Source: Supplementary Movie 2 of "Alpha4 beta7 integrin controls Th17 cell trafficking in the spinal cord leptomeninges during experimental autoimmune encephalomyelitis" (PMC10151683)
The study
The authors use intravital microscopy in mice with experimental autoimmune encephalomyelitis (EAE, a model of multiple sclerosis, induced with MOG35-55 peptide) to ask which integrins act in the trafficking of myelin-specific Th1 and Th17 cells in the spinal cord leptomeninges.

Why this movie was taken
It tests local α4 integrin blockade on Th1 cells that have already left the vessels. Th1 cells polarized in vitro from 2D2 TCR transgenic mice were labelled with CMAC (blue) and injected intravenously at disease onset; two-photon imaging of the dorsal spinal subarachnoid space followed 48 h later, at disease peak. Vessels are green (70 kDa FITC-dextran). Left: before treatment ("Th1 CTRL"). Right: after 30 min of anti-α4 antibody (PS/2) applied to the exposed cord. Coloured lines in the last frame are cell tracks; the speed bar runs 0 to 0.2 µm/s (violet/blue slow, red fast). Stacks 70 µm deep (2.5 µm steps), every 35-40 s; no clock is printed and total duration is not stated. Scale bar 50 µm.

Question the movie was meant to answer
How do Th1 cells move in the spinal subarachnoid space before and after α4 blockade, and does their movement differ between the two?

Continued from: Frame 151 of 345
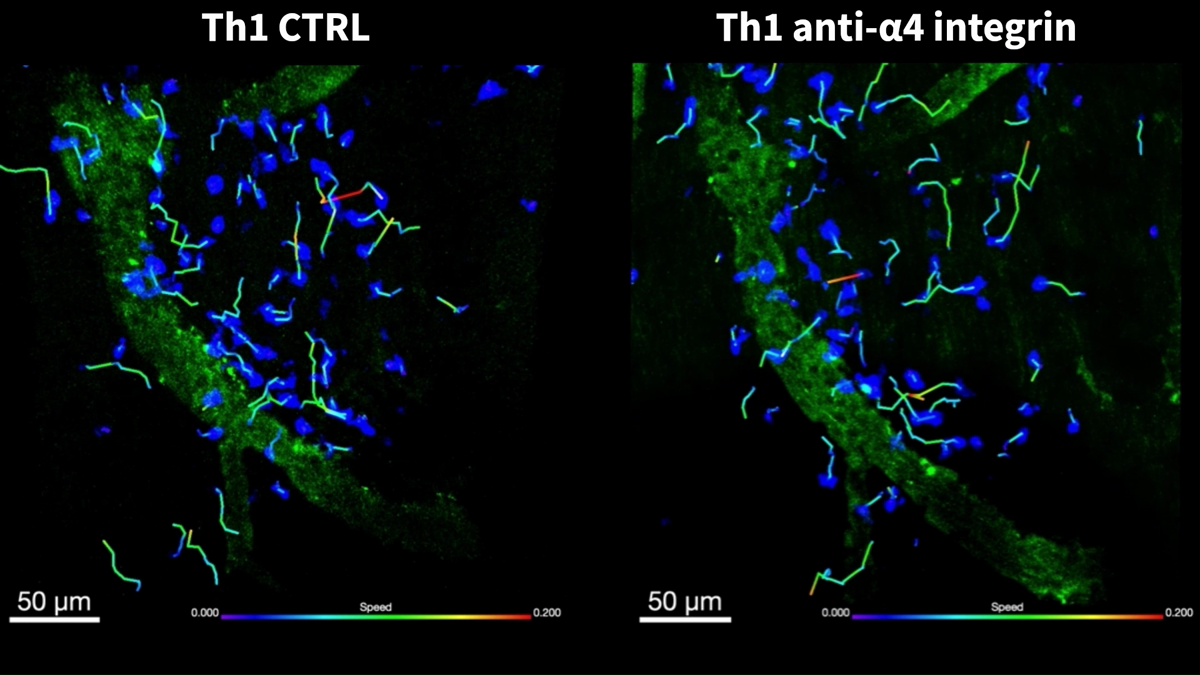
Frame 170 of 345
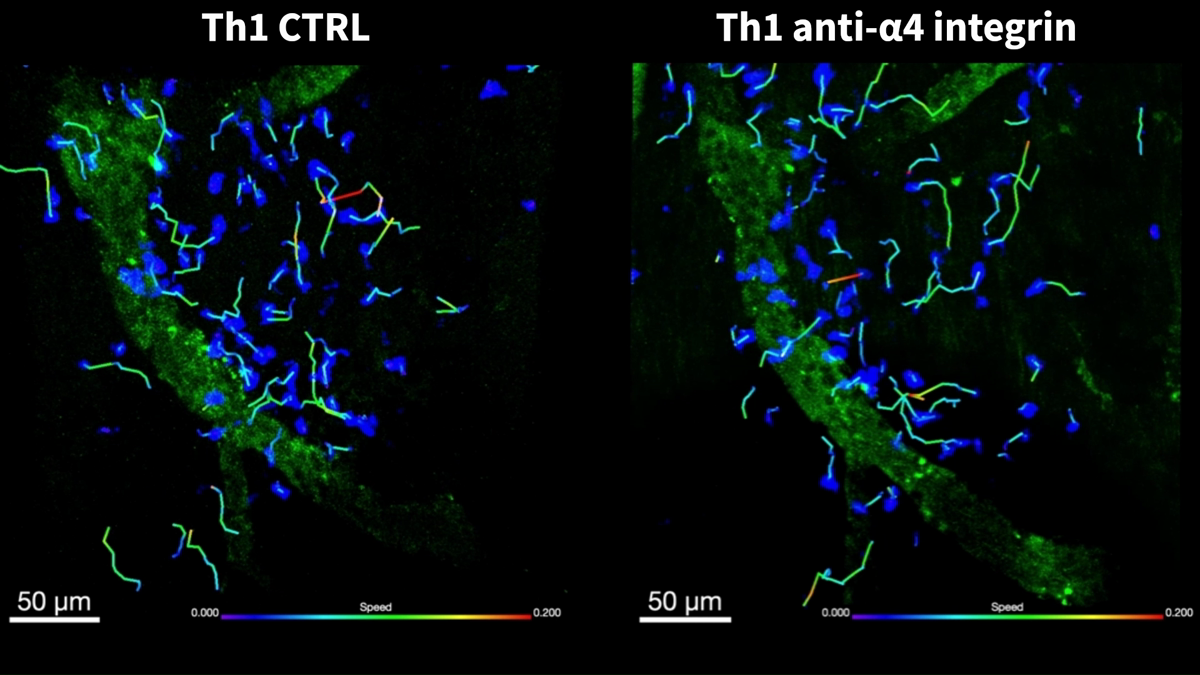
Th1 cells take one more step in both conditions, and this time several of them change direction. Before treatment, the cell on the exceptional track, which had moved on only slowly, makes another fairly quick step and bends toward neighbours. A cell far from the venule doubles back almost along its own path, while the zigzag cell beside the venule turns outward into the tissue. Such varied turns on neighbouring cells favour individual repolarisation of the actin front over flow or tissue drift. The clump over the venule changes outline but stays put, consistent with a local hold.

After PS/2, a cell away from the venule turns sharply from its previous heading, with its body at the new end of the track. Another lengthens its path between the venule and that cell, and one beside the lower venule inches forward. α4-targeted cells thus still turn and gain traction, probably through other adhesions or confinement. One step shows no clear difference in pace.

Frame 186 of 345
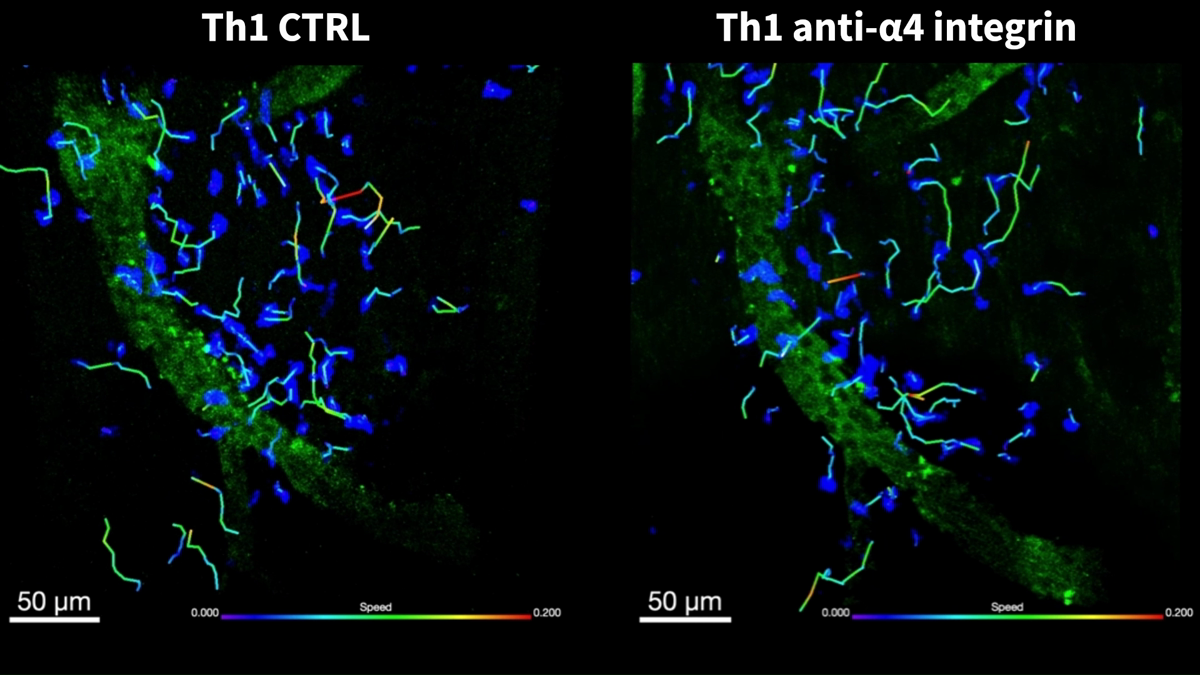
Th1 cells take about one more step in both conditions, and some holds between neighbours loosen. Before treatment, a gap opens in the clump over the venule, separating a compact group from cells along the vessel edge. Its members are therefore less firmly bound than earlier notes implied, although their shared location still suggests local retention. The cell at the dextran-bright spot stretches away but still reaches its edge, while a neighbour leaves the vessel wall sideways into the tissue. Another, beside the small lower branch, takes a fairly fast step outward. These departures fit individual repolarisation, with adhesion released at the rear.

After PS/2, one cell away from the venule bends its path into a new heading and another turns back sharply, but most neighbours barely advance. α4-targeted cells can still steer. Control supplies the clearest fast step here, but one such step doesn't show that blockade slows crawling. Rounded dark patches in the treated vessel's dextran are probably unlabelled blood cells excluding tracer.

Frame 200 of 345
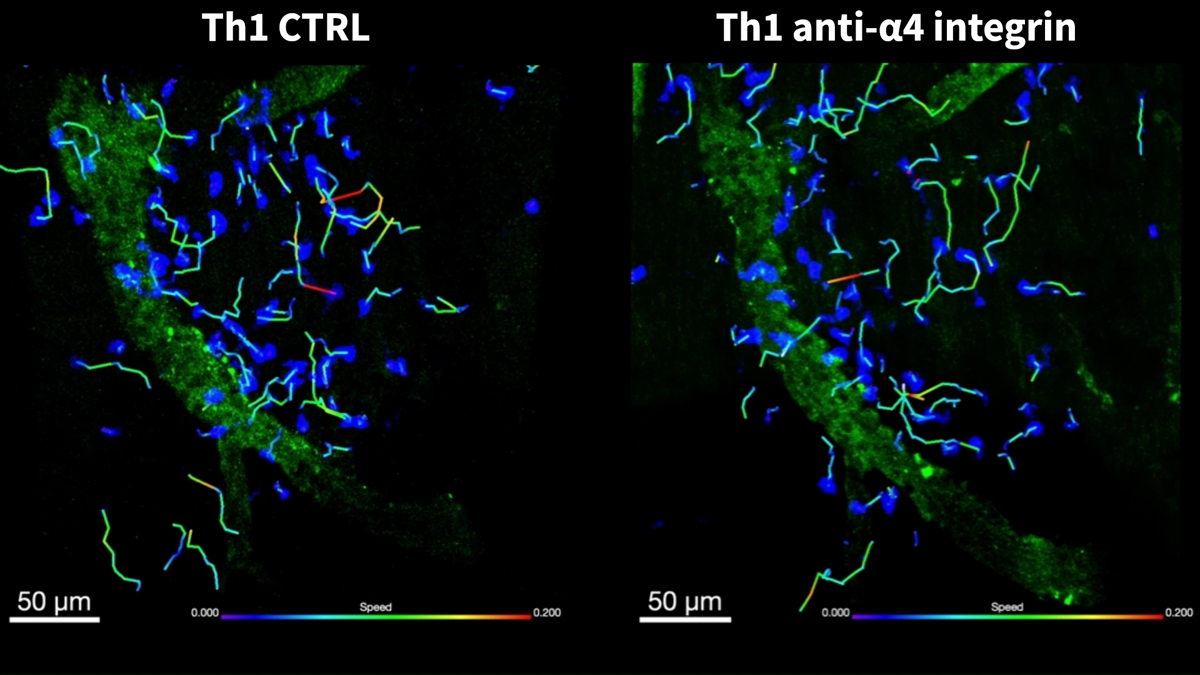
Th1 cells take about one more step in both conditions, and control supplies another near-maximal move. The cell on the long, straight path away from the venule, which was already stretching sideways, turns and adds a step of nearly 20 µm. That stretch fits a new actin-rich front followed by release of the rear. However, a faint neighbour lay close to the step's end, and a dim body remains near its start, so a tracking switch is again possible. Near the upper vessel, two control cells form a joined outline, touching or overlapping in depth. On the venule's opposite side, a dim cell brightens, probably by shifting depth. The clump over the venule stays.

After PS/2, the track with the near-maximal step beside the venule gains a slower segment in the same direction, making net movement a little more likely than a tracking error. A more distant cell lengthens its path at moderate speed. α4-targeted cells thus keep crawling, and rare fast steps in either group don't establish a difference in average speed.

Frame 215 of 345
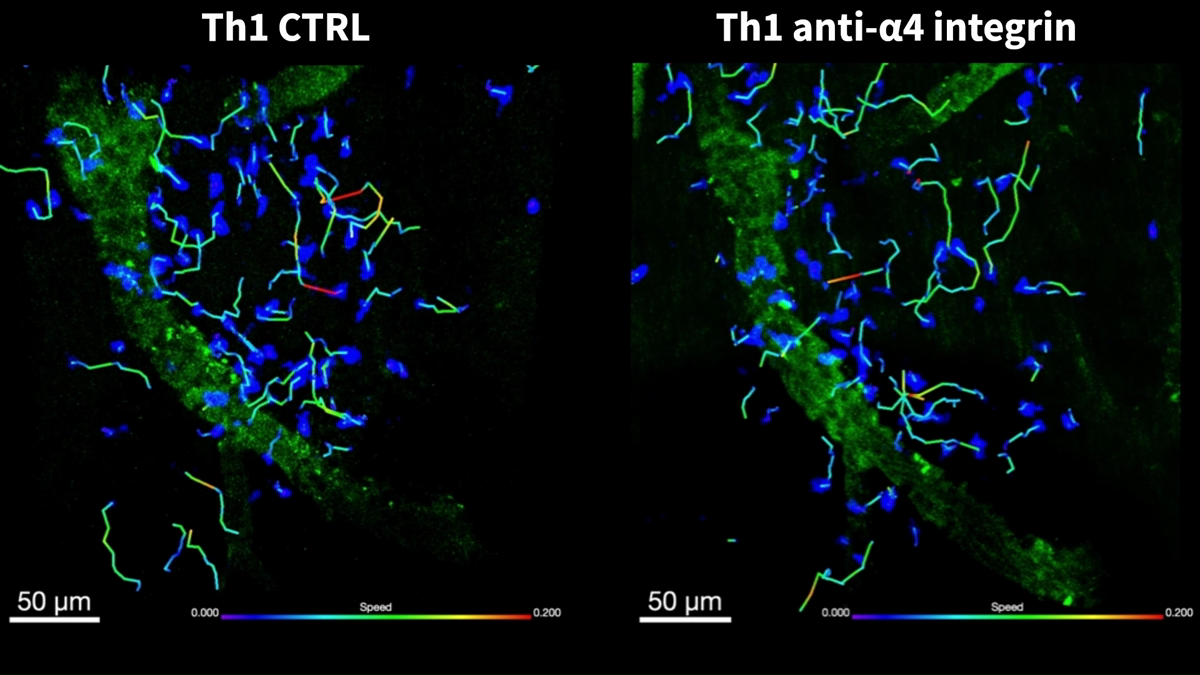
Th1 cells take about one more step in both conditions, and control cells again loosen brief contacts. Before treatment, the joined outline near the upper vessel separates into two bodies, so any contact was short or only overlap in depth. The cell beside the dextran-bright spot stretches farther into the tissue and lengthens its track, although its rear still lies close to the spot; a nearby cell also advances outward. At the vessel edge of the clump, a track now curls back along the wall, suggesting local searching rather than complete arrest. The cell at the end of the recent near-maximal step barely advances, consistent with a lunge followed by re-attachment, though a tracking error remains possible.

After PS/2, a fairly fast segment appears where several tracks converge beside the lower venule, while many neighbours mainly reshape. α4-targeted cells can therefore still move quickly as well as slowly, probably using other adhesions or confinement. No consistent difference from control is visible.

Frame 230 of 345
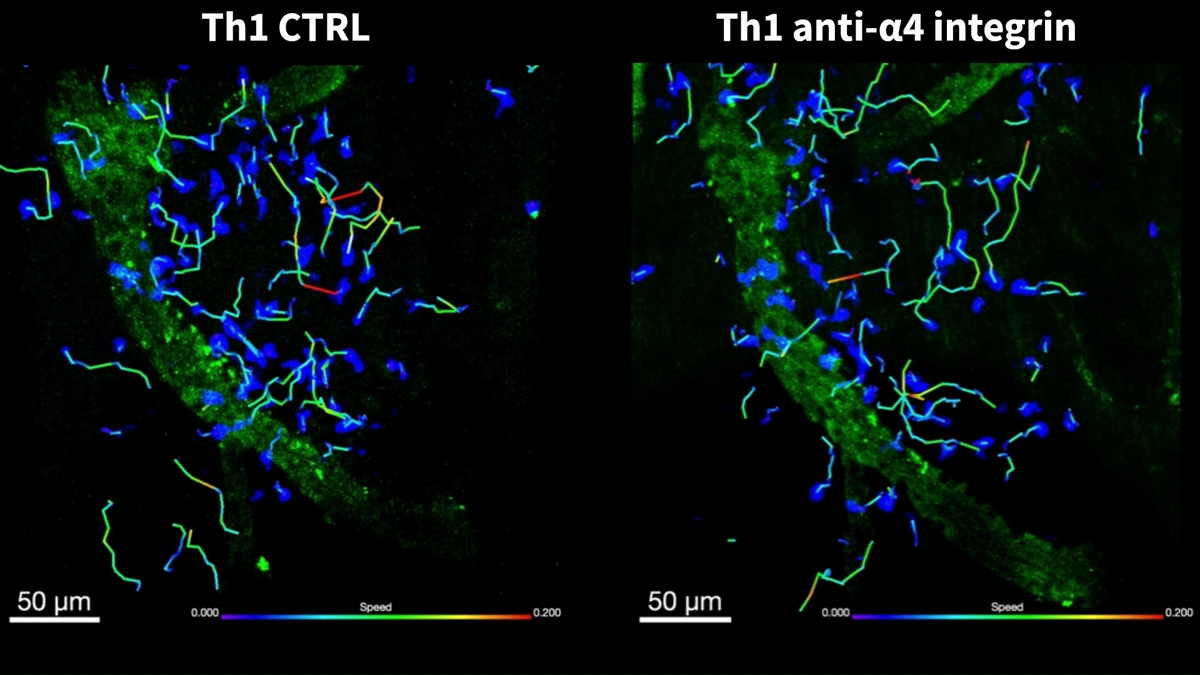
Th1 cells keep crawling in short steps through about one more time point, and few cross much ground. Before treatment, a cell near the upper vessel makes the clearest move, lengthening its track by roughly 15 µm toward the vessel's edge. On the venule's opposite side, another moves a little farther from the wall. The cell that left the dextran-bright spot barely advances, and the clump over the venule stays, so neighbours still differ between propulsion and local hold.

A bright dextran patch appears beside the small lower branch, and a smaller signal now overlaps an isolated Th1 cell far from the venule. Either may be a tracer-loaded phagocyte entering the imaged depth, though debris or local leakage is possible. Rounded dark areas interrupt the dextran in both venules, as they have since the first frame. These are probably unlabelled leukocytes, slow or attached enough to be resolved, and such shadows are not specific to PS/2.

After PS/2, most cells reshape or advance only slightly. One quiet step, without a sustained slowing, cannot show that α4 blockade reduces motility.

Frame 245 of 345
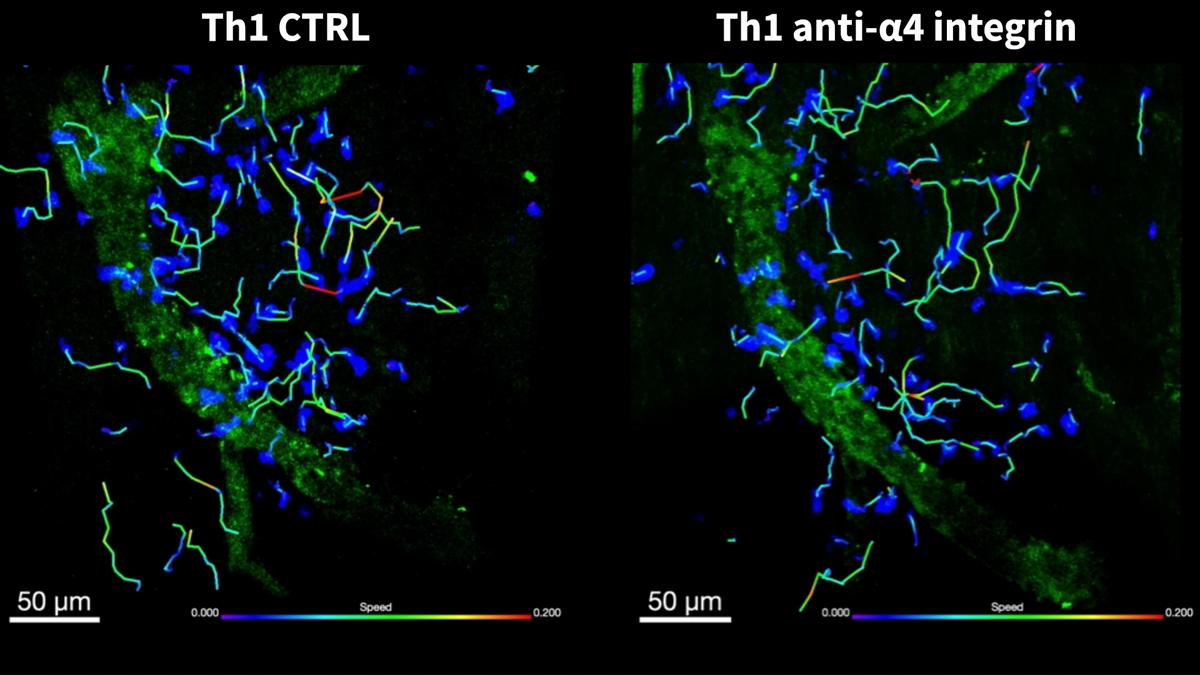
Th1 cells take about one more uneven step, and each group now supplies a long move. Before treatment, a cell near the exceptional track adds a fresh segment of about 15 µm back toward the upper vessel, ending on a cell body. This could be another reversal of the actin front, but crowding allows a tracking switch. One member of the clump over the venule now stretches past the vessel's far edge, so it is starting to leave its neighbours. Most other cells mainly reshape.

After PS/2, the track with the near-maximal step gains another fairly quick segment leading away from the venule. This makes sustained movement likelier, so α4-targeted cells can keep a heading. A near-maximal segment also appears at the field's upper edge, where its origin is uncertain.

Beside control's small branch, the bright dextran patch vanishes while the branch itself shows more tracer. A shift in depth or filling fits better than continuing leakage. Elsewhere, a dextran-bright body lies about 20 µm from where a small dextran signal overlapped the isolated Th1 cell, possibly a mobile phagocyte. No consistent group difference is visible.

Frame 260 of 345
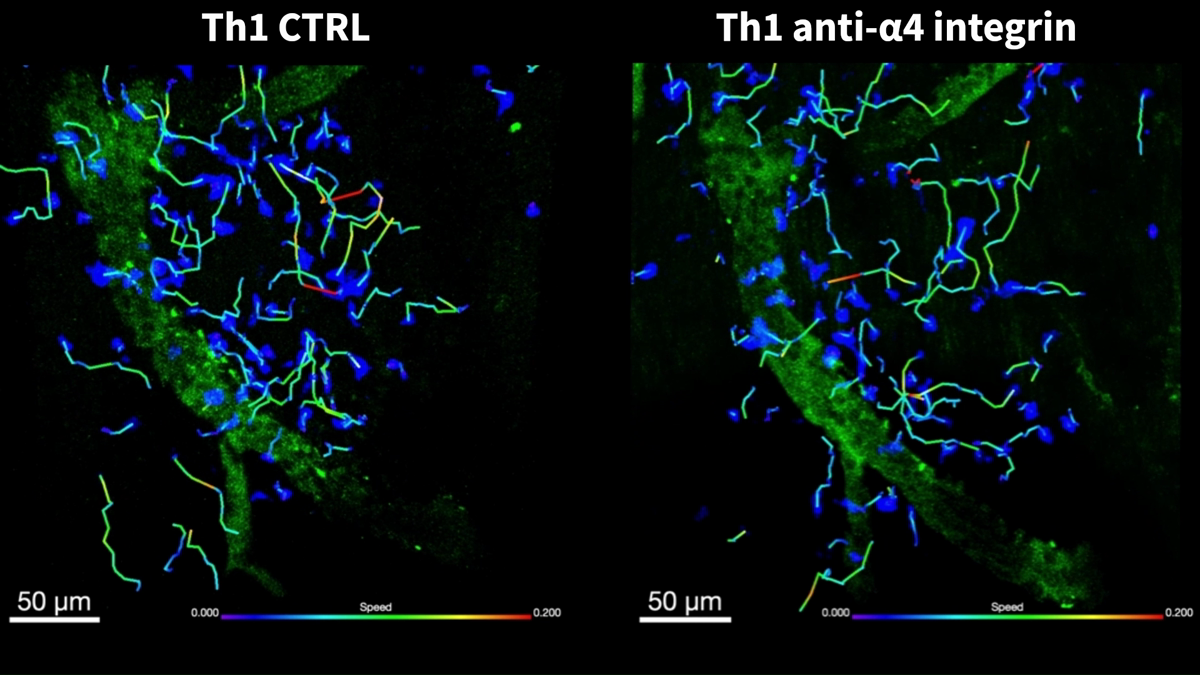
Th1 cells take about one more step in both conditions, and one control cell leaves the clump over the venule. Its body now lies outside the vessel's far edge, trailing a tail back over the lumen while the rest of the clump stays. It could have crawled above or below the vessel, or crossed its wall; this projection cannot say, but few Th1 cells were found inside vessels at this stage in other work (PMC6813462). Such a departure shows that the clump's hold can be released. Nearby, the cell that left the dextran-bright spot broadens against a neighbour, and the cell at the end of the near-maximal step takes on a branched outline without advancing. Both fit probing protrusions, though overlap in depth could look similar. One isolated cell below the venule adds a short step.

After PS/2, a similarly isolated cell lengthens its path at moderate speed, while most neighbours barely advance. Quiet and moving cells still coexist in both groups, with no clear difference.

Control's dextran-bright body now lies about 28 µm farther on while the isolated Th1 cell stays put. A mobile phagocyte is possible, but so is drifting debris. The treated vessel's lower branch brightens, as it did briefly at frame 110, probably through filling or a depth shift.

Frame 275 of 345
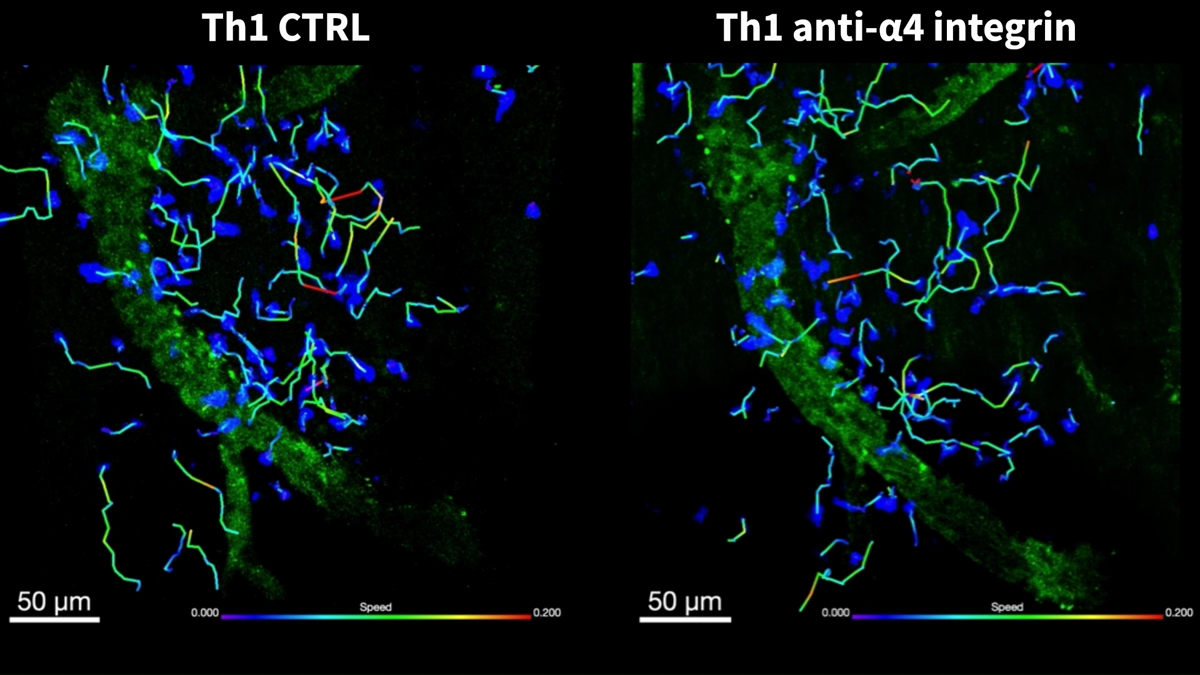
Th1 cells take about one more step in both conditions, and control cells again separate after brief crowding. Before treatment, the broad shape near the dextran-bright spot becomes more compact, while a track beside it lengthens by roughly 15-20 µm toward the group near the upper vessel. The neighbouring cells therefore seem to have touched or overlapped only briefly. The cell leaving the clump moves farther beyond the venule's far edge, still trailing a tail, as expected if it is releasing its rear. Another cell, below the exceptional track, adds a fairly long path, and one on the venule's opposite side moves out of view. A short near-maximal segment appears among crowded cells beside the lower venule, where a tracking switch is easy.

After PS/2, a track in the convergence beside the lower venule curls into a loop, suggesting local searching, and most neighbours mainly reshape. α4-targeted cells thus still turn, and no consistent difference from control is visible.

Control's dextran-bright body continues another 24 µm or so on roughly the same heading and now sits, smaller, at the edge of a Th1 cell near the field's border. Three successive moves of 20-30 µm favour a fast-crawling, tracer-loaded leukocyte, though drifting debris is not excluded. The treated vessel's lower branch dims again, favouring a changing depth or flow over lasting filling.

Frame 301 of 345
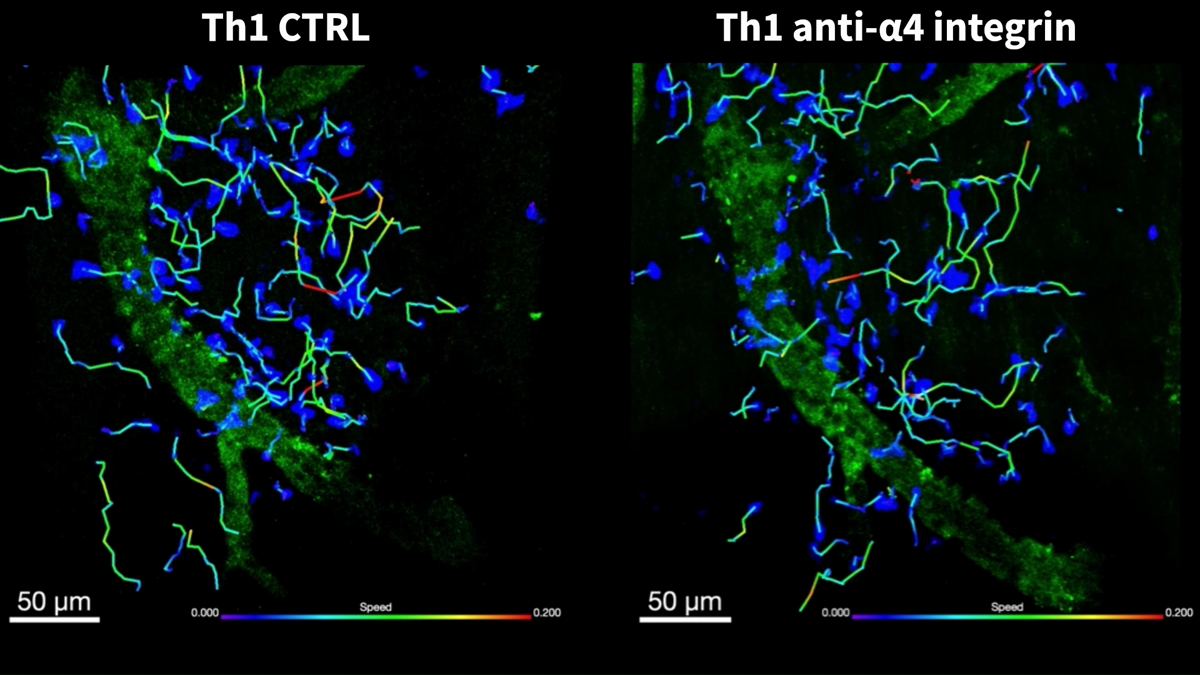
Th1 cells keep their stop-and-go crawling through two more steps, with small advances and no abrupt change of pace. Before treatment, the cell that left the dextran-bright spot adds roughly 10 µm over these steps, its path now reaching the crowded tracks farther from the vessel. This strengthens the case that its stay by the spot was a temporary hold. The cell that left the clump is now clear of the venule's far wall, and a neighbour on the other side begins to move outward, so the clump is dispersing while a few members remain.

After PS/2, a cell travels almost 20 µm out of a small group away from the venule and elongates as it goes, while those behind it merge into a broader shape, by contact or by overlap in depth. Cells over the venule also change outline, while most isolated cells barely move. α4-targeted cells thus keep remodelling and can leave their neighbours, and no consistent group difference is visible.

Control's moving dextran body is gone, and a small one appears about 80 µm from any part of the course seen since frame 245, so it is probably a different object. The treated vessel's lower branch becomes partly visible again, favouring fluctuating depth or flow.

